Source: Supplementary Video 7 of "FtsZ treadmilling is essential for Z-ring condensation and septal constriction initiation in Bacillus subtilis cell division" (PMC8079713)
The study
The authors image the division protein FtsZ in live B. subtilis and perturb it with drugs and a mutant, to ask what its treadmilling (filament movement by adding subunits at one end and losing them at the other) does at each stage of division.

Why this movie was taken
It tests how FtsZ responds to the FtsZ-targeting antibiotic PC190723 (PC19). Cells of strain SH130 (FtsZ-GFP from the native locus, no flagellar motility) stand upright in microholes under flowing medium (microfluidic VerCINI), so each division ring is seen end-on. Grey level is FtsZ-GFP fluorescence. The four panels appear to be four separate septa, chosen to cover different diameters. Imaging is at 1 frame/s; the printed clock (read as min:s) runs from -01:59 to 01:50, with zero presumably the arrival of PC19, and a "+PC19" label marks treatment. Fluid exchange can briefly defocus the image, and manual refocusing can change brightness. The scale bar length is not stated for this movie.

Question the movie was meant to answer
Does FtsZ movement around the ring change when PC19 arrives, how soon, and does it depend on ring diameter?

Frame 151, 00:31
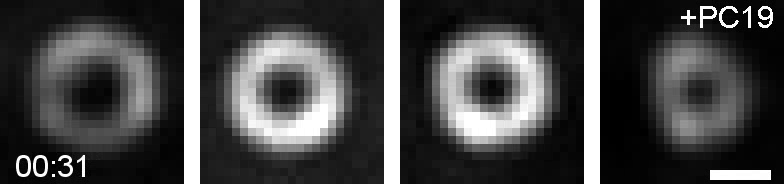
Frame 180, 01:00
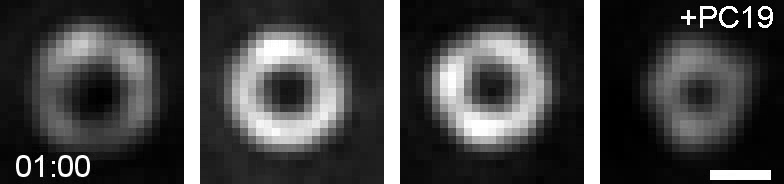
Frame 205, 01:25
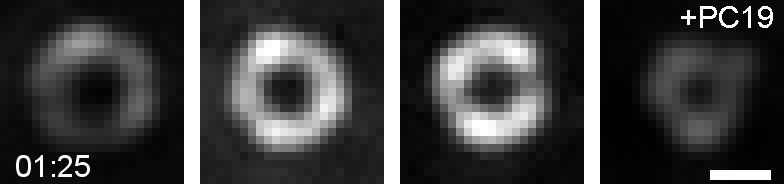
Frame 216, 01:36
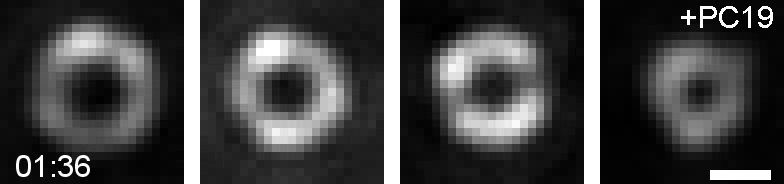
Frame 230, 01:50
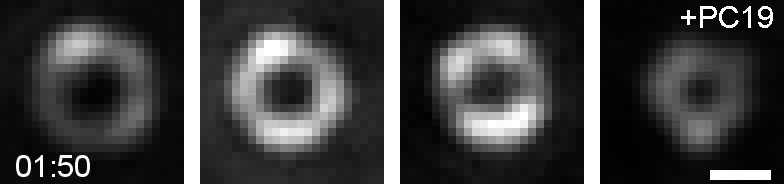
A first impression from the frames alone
A stalled FtsZ ring breaks up into separate bundles, well after movement has stopped. Seen: travel has largely gone by about 00:13, but this ring stays closed and fairly continuous until about 01:00. A right-hand gap then deepens from about 01:02 and a lower-left gap from about 01:14. Neither gap moves or refills before 01:50, while the bottom stretch thickens. Known: PC19 stabilises FtsZ polymer. Inference: there may be two steps, a fast block of treadmilling and then, tens of seconds later, slow lateral bundling or coarsening that drains the thin regions. The gaps deepen while the neighbouring stretches stay sharp, so uniform defocus does not explain them. Only this ring shows it clearly; the second shows a milder version.

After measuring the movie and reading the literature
Frozen division ring looks gapped, cause unclear
After an antibiotic freezes the moving FtsZ filaments, one of four division rings clearly opens two dim gaps over the next minute, but all four rings end up dimmer along nearly the same image direction, so an imaging effect may explain much of it and break-up into bundles is not shown.

Missing first: there is no focal stack, no polarisation control, no second end-on PC19 movie, and no count of filaments per bundle. None can be made from these files. One test that could be run came out against the finding.

FtsZ filaments treadmill round the B. subtilis division ring, and PC190723 freezes them within seconds. The first reader saw one frozen ring open two gaps and suggested a second, slow bundling step.

The gaps are in the pixels, clearly in 1 of 4 rings and mildly in one more. In ring 3 the right sector loses about half its signal from +30 to +100 s and the lower-left about 60% from +40 to +107 s, starting near +35 and +61 s. Momentary thin patches are ordinary in treadmilling rings; lasting ones are not. A fixed sector stays below 60% of the mean for 24 s, against 2 s before drug and at most 13 s in eight control rings. Display saturation makes the earlier, even phase look more even than it was.

Bundling is not supported. Between about +40 and +104 s almost nothing around the ring gains: 4 of 72 bins rise and gain is 0.00 of loss. From about +60 s it is 0.21, still small, though clipped peaks make the balance inexact. The delay appears in 2 of 4 rings, so there is no two-step rule.

The strongest objection is direction. Late in the movie, all four rings are brightest along almost the same image axis, 106-114 degrees (post-hoc p=0.0012). Groups of control rings mostly do not align, and their two-fold pattern is weaker. Taking away the part shared by the other three rings leaves ring 3's gaps at 0.77 and 0.73 of the mean, in the range of control rings. Independent bundling in four cells should not choose one direction; optics, a common tilt or flow might. Yet simulated blur and tilt fit poorly: the ring does not widen as expected, its radius shrinks at only one gap, and rings do not flicker together. The cause of the shared axis is therefore unknown.

Real loss of FtsZ from thin stretches remains possible. Total signal overshoots, then falls, and foci appear elsewhere in cells by 4 min, but that transfer was not measured.

The source paper plots this septum in Fig. 2b with the late dark stripes visible, and Supplementary Fig. 12 reports speeds only. The nearest known result, punctate FtsZ and missing Z-rings under PC190723 in B. subtilis, already covers the end state. What is left is an early, single-ring timing with an uncertain cause.

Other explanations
1. Real net loss of FtsZ from thin stretches of an arrested ring, to cytoplasm or extra-septal foci; about 35%. For: total flux overshoots (5629 before drug to 7235 at +40 s) and falls to 5666; the two gap zones hold 29% of the ring and 62% of the loss; foci are plain by 4 min in MOESM15; authors say immobile filaments still turn over. Against: the shared axis, one clear ring, and residual gaps in the control range after removing it. Transfer to foci was not measured.
2. Lateral bundling or coarsening within the ring (the reader's mechanism); about 8%. For: the 290 deg arc rises from 6423 (+70) to 8033 (+107). Against: gain/loss 0.00 from +37-46 s and 0.21 from +57-64 s; clipped peaks make this balance inexact. Filament number per bundle is not resolvable at 65 nm per pixel.
3. Only frozen pre-existing unevenness; about 5%. Against: ring 3's correlation with its final pattern is 0.15-0.18 at +15-20 s and 0.81 at +80 s.
4. Bleaching; about 2%. Pre-drug flux 5942 to 5629; it would not select two sectors.

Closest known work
PMC5045927 (opened) is nearest: B. subtilis FtsZ-GFP with PC190723 gives many foci throughout cells lacking Z-rings. Same drug, species and end trend; differs in being a static side-view end state. What would be left as new is only the end-on timing of ring patchiness in the first 2 min, on one clear ring.
PMC8079713 (source, opened): same data; kymograph plotted, gaps not discussed in passages read.
PMC3439403 (opened): gaps of 118-200 nm in about 15% of untreated Z-rings; no drug.
PMC10994846 (opened): S. aureus EzrA-sGFP arrest by PC190723; no late gaps in passages read.
PMC10994842 (opened): PC190723 VerCINI of PBP2B, not FtsZ density.
PMC7921118 (abstract only): early Z-rings disintegrate under ADEP.

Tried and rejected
General two-step rule: rejected; a delay is seen in rings 2 and 3 only (2 of 4), while ring 1 contrast rises from arrest and ring 4 by +20 s. In-plane blur and single-ring tilt were simulated and neither fits fully. Correction: two-fold axes printed in a check had the wrong sign, so the co-variation test in a check used the wrong axis; both were redone, and this uncovered the shared axis that changed my first conclusion. Side-view break-up in MOESM15 was uninformative because a ring projects as two spots. Clipping was checked and affects the early uniform phase, not gap pixels.

